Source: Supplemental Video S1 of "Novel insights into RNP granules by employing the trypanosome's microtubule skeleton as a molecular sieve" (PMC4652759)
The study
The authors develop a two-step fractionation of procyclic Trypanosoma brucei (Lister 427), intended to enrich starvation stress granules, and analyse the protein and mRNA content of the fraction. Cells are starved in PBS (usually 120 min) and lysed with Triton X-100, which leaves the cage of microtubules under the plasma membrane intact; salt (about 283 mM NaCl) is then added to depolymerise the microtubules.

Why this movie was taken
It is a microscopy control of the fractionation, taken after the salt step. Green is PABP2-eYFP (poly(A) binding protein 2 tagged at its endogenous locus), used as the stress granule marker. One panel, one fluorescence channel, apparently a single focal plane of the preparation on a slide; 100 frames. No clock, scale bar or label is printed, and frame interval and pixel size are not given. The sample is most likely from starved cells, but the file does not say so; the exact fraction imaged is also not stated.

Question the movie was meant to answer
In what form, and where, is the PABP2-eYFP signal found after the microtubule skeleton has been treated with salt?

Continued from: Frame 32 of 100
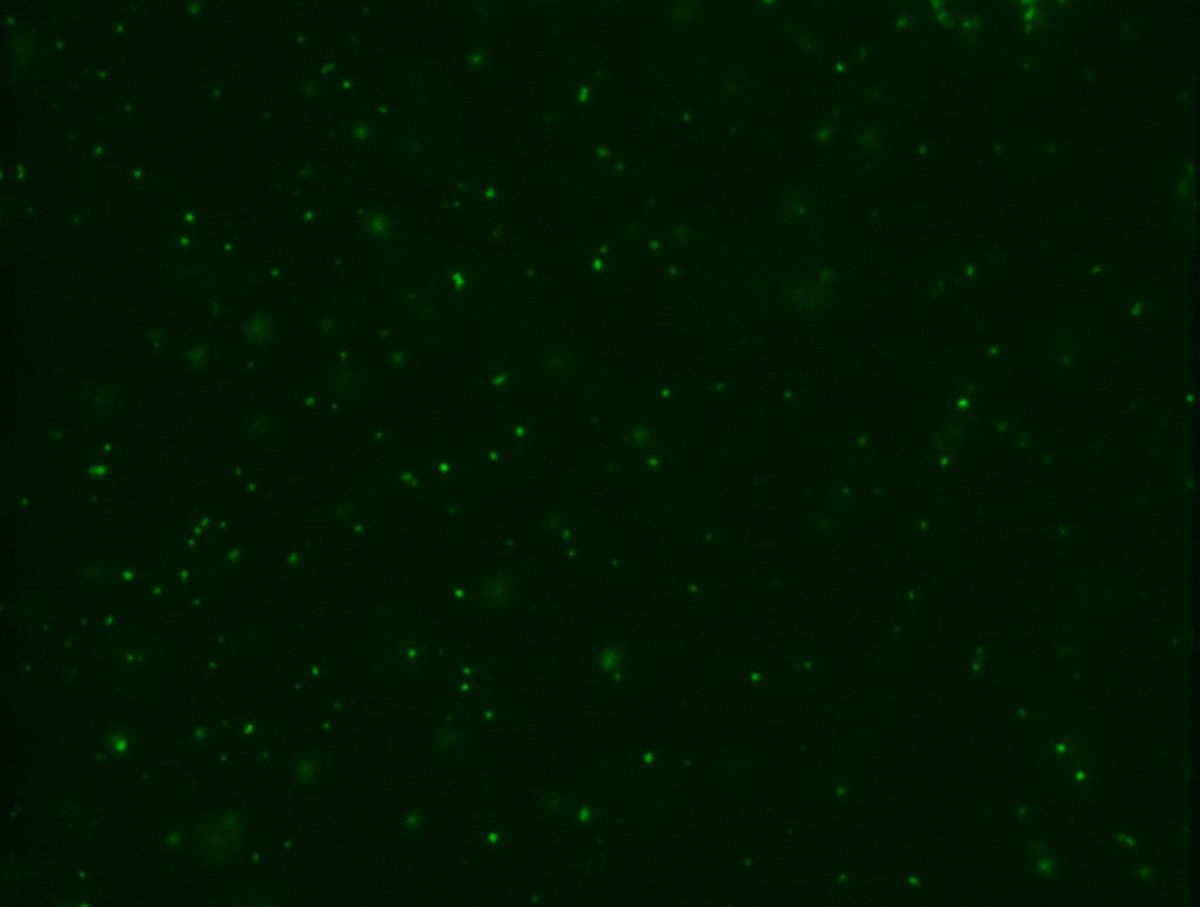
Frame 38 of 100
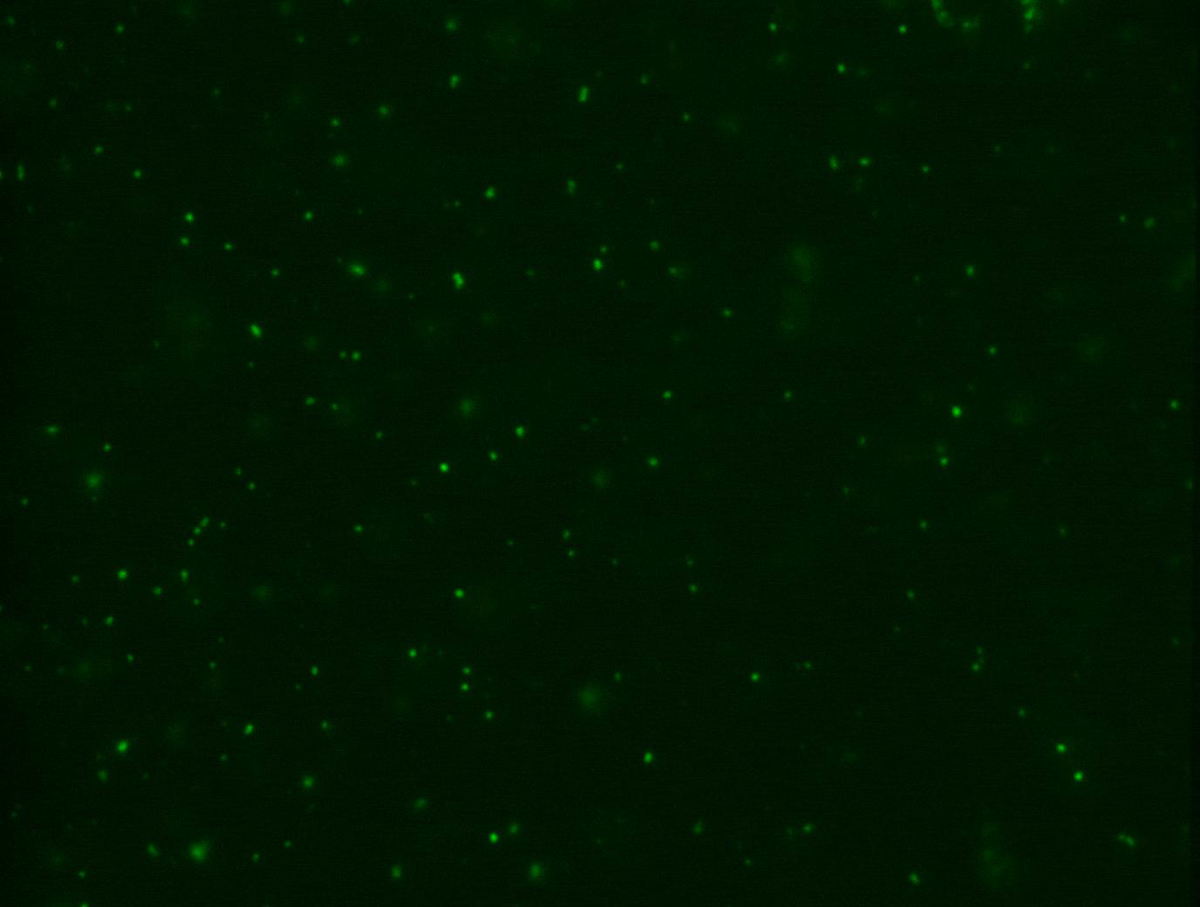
Released PABP2 granules continue to move through the fluid in three dimensions, and a third behaviour, between free and fixed, may be present. Near the centre, one granule jiggles by about its own width around the point where it has been since the start, without being carried off by the drift, as a flexible tether would allow. To the right of centre, a bright granule stays sharp but shifts by only a little more than its own width, and hardly at all in the last few frames. A tether or drag close to the glass could restrict it too; six intervals are too few to exclude slow free diffusion.

Encounters still form and end. Below the centre, the granule that had sharpened beside a fixed partner leaves it and spreads into a disc. On the left, another drifts to the side of a fixed granule, and near the bottom a faint disc sharpens as it reaches another; neither new contact shows binding yet.

At lower left a broad patch condenses into a bright granule, while one at lower right spreads into a diffuse patch. The curved row and upper-edge clusters are unchanged, so there is still no sign of dissolution or general release.

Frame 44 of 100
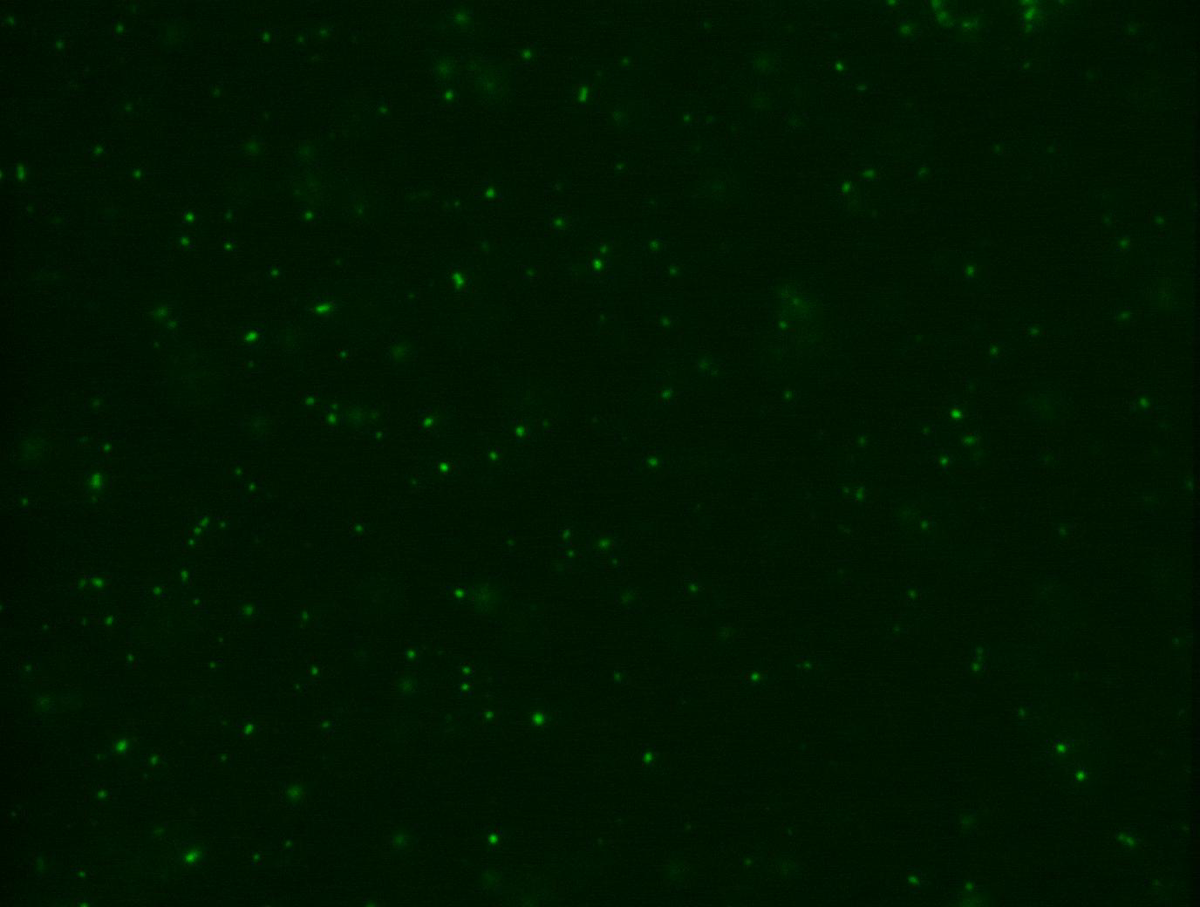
The undecided contacts have mostly ended. On the left, one of two neighbouring PABP2 granules leaves its stationary partner and spreads into a disc, and near the bottom another fixed granule is alone again. So free granules collide often, but I see little lasting adhesion.

Others return to focus while drifting sideways: below the centre, a broad disc condenses into one of the brightest granules. On the left, an elongated particle blurs, reappears intact and then turns its long axis by about a right angle, again consistent with tumbling. By contrast, the bright granule right of centre still stays within about its own width, so restriction or weak attachment now looks more likely than free diffusion.

In the upper middle, a hazy two-lobed patch becomes a cluster of several granules in a shared haze. Its rough cohesion suggests an aggregate or granules held in a floating cell remnant, though separate granules overlapping in depth remain possible. The curved row and upper-edge clusters persist.

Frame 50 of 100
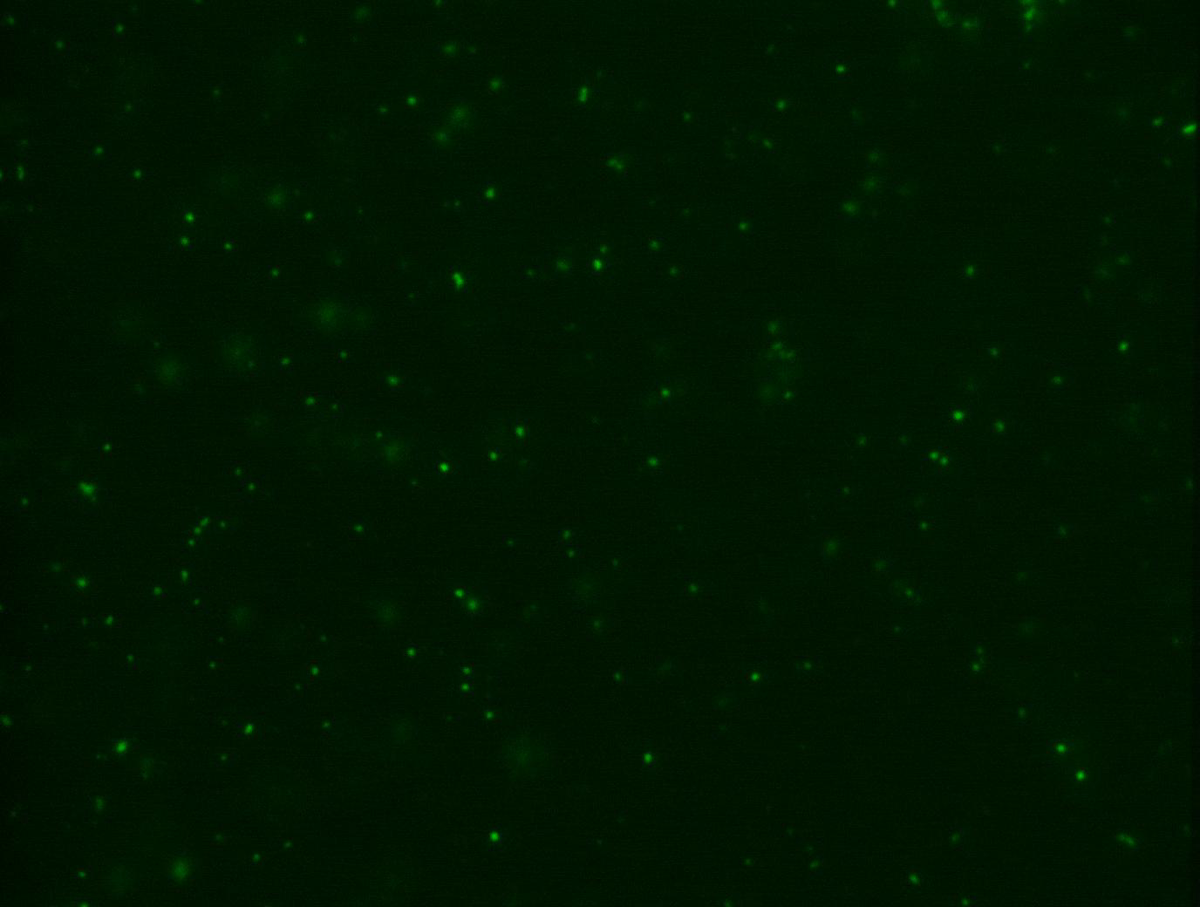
Granules in the upper-middle cluster now appear to travel together, which strengthens the idea that some PABP2 assemblies remain linked after the salt step. The group sharpens into several granules and drifts toward a stationary granule below it, overlapping it by this frame. Its internal arrangement changes, so this could be a tumbling or flexible body, such as a floating cell remnant or a loose aggregate; without a corset or membrane marker I cannot choose between them.

Single particles remain free. On the left, the elongated one swings through a right angle and back, looks round and bright for one frame, then spreads into a disc: continued tumbling, then loss of focus. Its bright neighbour also blurs, as does the bright granule below the centre.

Two new contacts are undecided. One granule sharpens beside a fixed one below the centre, and another reaches a fixed one right of centre. Just above that second contact, the restricted granule has barely moved, further supporting attachment.

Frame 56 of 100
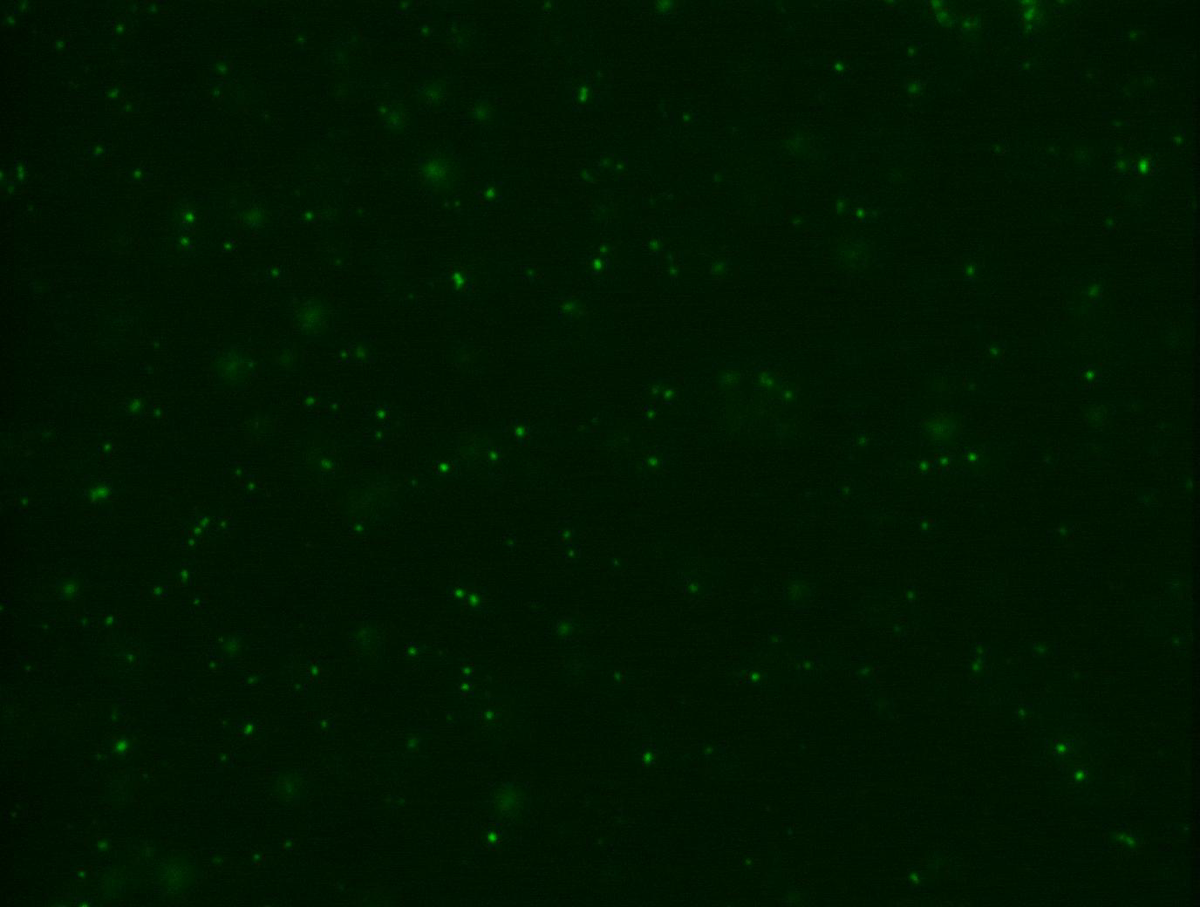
The PABP2 granule right of centre appears to have been held and has now let go. It stays sharp at first and keeps to about its own width, as it had since about frame 35, then over the last three frames moves down and left and spreads into a broad disc, while the fixed granules just below stay in focus. It has left the focal plane. The steady drift should have carried a free granule several widths over such a pause, so weak, reversible attachment, to glass or residual cell material, explains it better than slow diffusion.

The undecided contact below it has also ended: the mobile granule steps away from its fixed partner, and a different one approaches from the other side. Further left, below the centre, one of a close pair shifts only slightly around its partner despite the drift, so a flexible tether is likely, although binding to the partner itself is unproven.

The upper-middle cluster loses focus, rearranges and moves off to one side of the stationary granule it had overlapped, without carrying it along. Its members stay near one another, but whether they are physically linked is less clear now. The curved row holds.

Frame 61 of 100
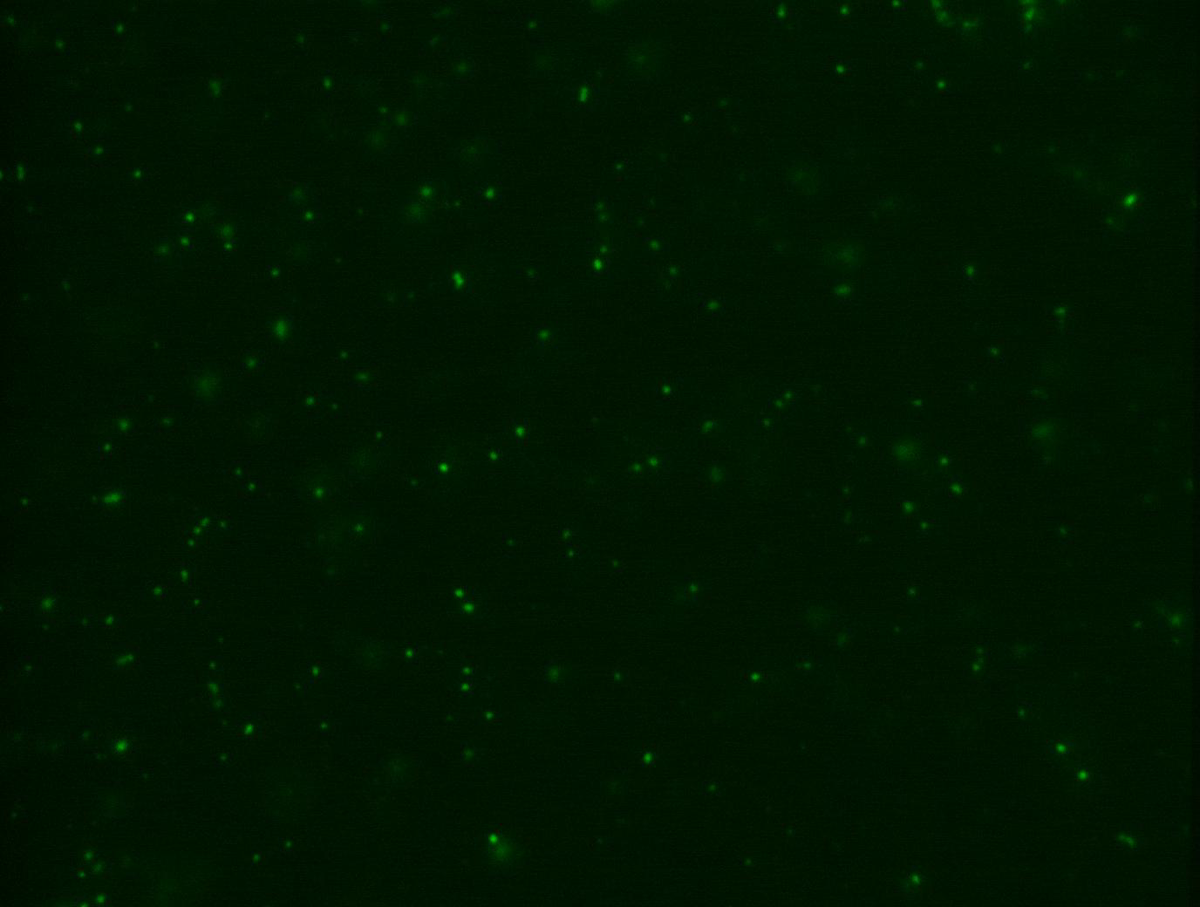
Free PABP2 granules keep drifting toward the lower left with the slow flow, on top of their Brownian motion. Particles well apart share this direction, while immobile granules, including the curved row, hold still. Attached granules resist a gentle current, so their staying put strengthens the case for anchoring, to glass or to remnants.

The upper-middle cluster comes partly apart. Two small granules sharpen into a short line ending at the stationary granule and swing round beside it, while another member sharpens well away. A flexible link within the line is possible, but the whole group is unlikely to be one rigid body.

Right of centre, one granule leaves the fixed one and another passes below it without binding. Near the bottom, a disc sharpens against a fixed granule and remains beside it for several frames; attachment is undecided. An elongated particle at right turns repeatedly before spreading into a disc, as expected of a free, tumbling assembly losing focus.

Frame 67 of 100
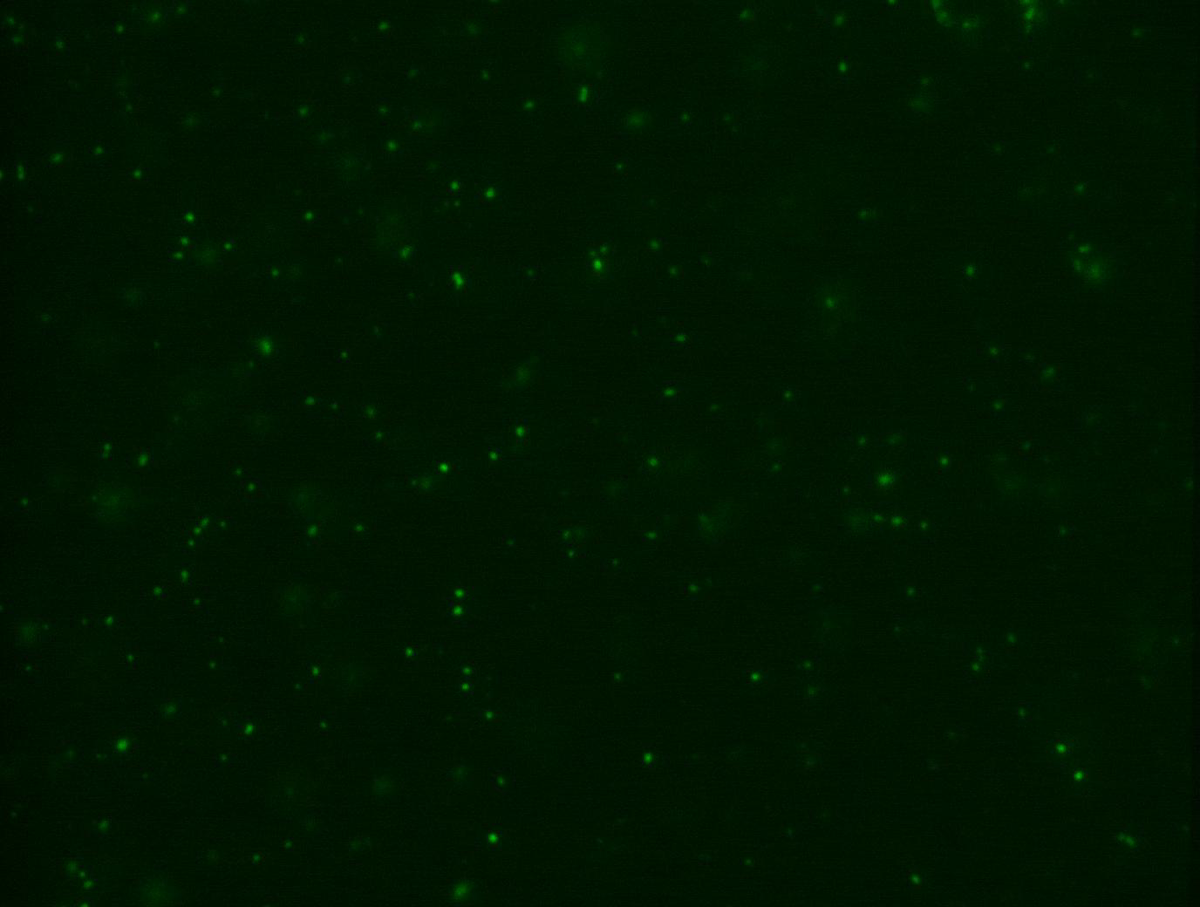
The slow flow continues to carry free PABP2 assemblies toward the lower left, and it acts as a gentle test of attachment. Right of centre, a broad disc condenses into a bright granule as it drifts, and another passes a fixed granule without stopping. Near the bottom, the disc beside a fixed granule leaves with the current and sharpens, so that contact was not lasting binding. In the upper middle, the short line breaks up: its two small granules swing below the stationary one, blur and move off, and neither is still beside it by this frame, so any link there was weak.

The close pair below the centre resists. Its lower member swings beneath its partner early on and then stays there, which favours a flexible link to partner, remnant or glass.

At upper right, a bright body drifts downward and resolves into several granules around a blurred one. They have travelled together, so this is probably a tumbling aggregate or remnant-held group turning to show its members, although it could be starting to separate. The curved row holds.

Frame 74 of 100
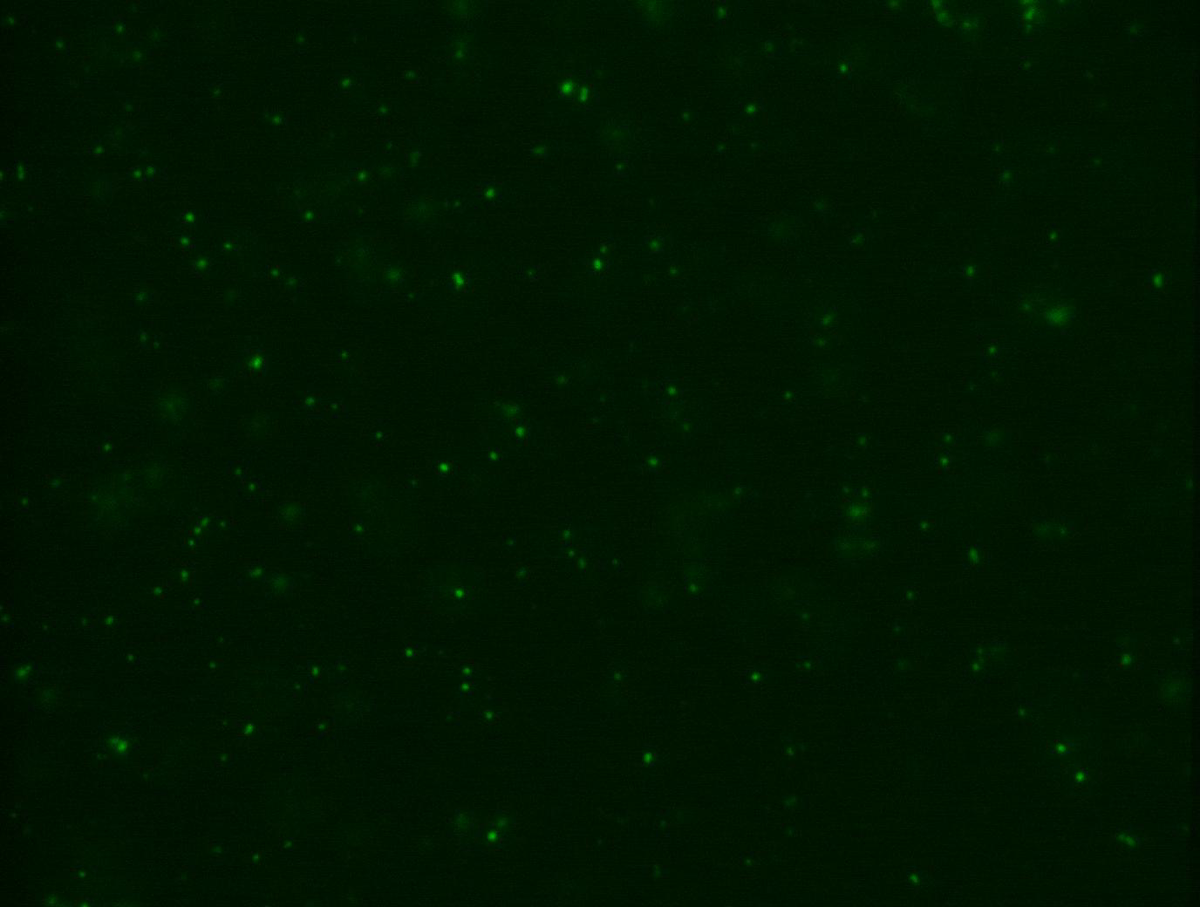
Gentle flow and diffusion keep testing which PABP2 assemblies are held, and one free granule now appears to be caught. On the left, a bright elongated granule that had been tumbling with the flow reaches a dim fixed granule and, for the last few frames, stops there, turning only slightly in place. The glass, a cell remnant or the dim granule itself could hold it. In the close pair below the centre the reverse happens: the lower granule, which had stayed beside its partner against the current for about thirty frames, moves up against it, blurs and is no longer resolved, leaving only a faint haze beside the intact upper one. It was probably held reversibly and has left in depth. The stationary granule in the upper middle is alone.

The upper-right body drifts down and to the left as a unit while its members rearrange into one bright mass with a dim satellite, which favours a tumbling aggregate or remnant-held group over one falling apart.

Right of centre, a small granule catches up with a bright drifting one and stays close for several frames. Shared flow could explain this without binding. At the top, a broad disc condenses into a bright granule beside a fixed particle. The curved row and upper-edge clusters hold.

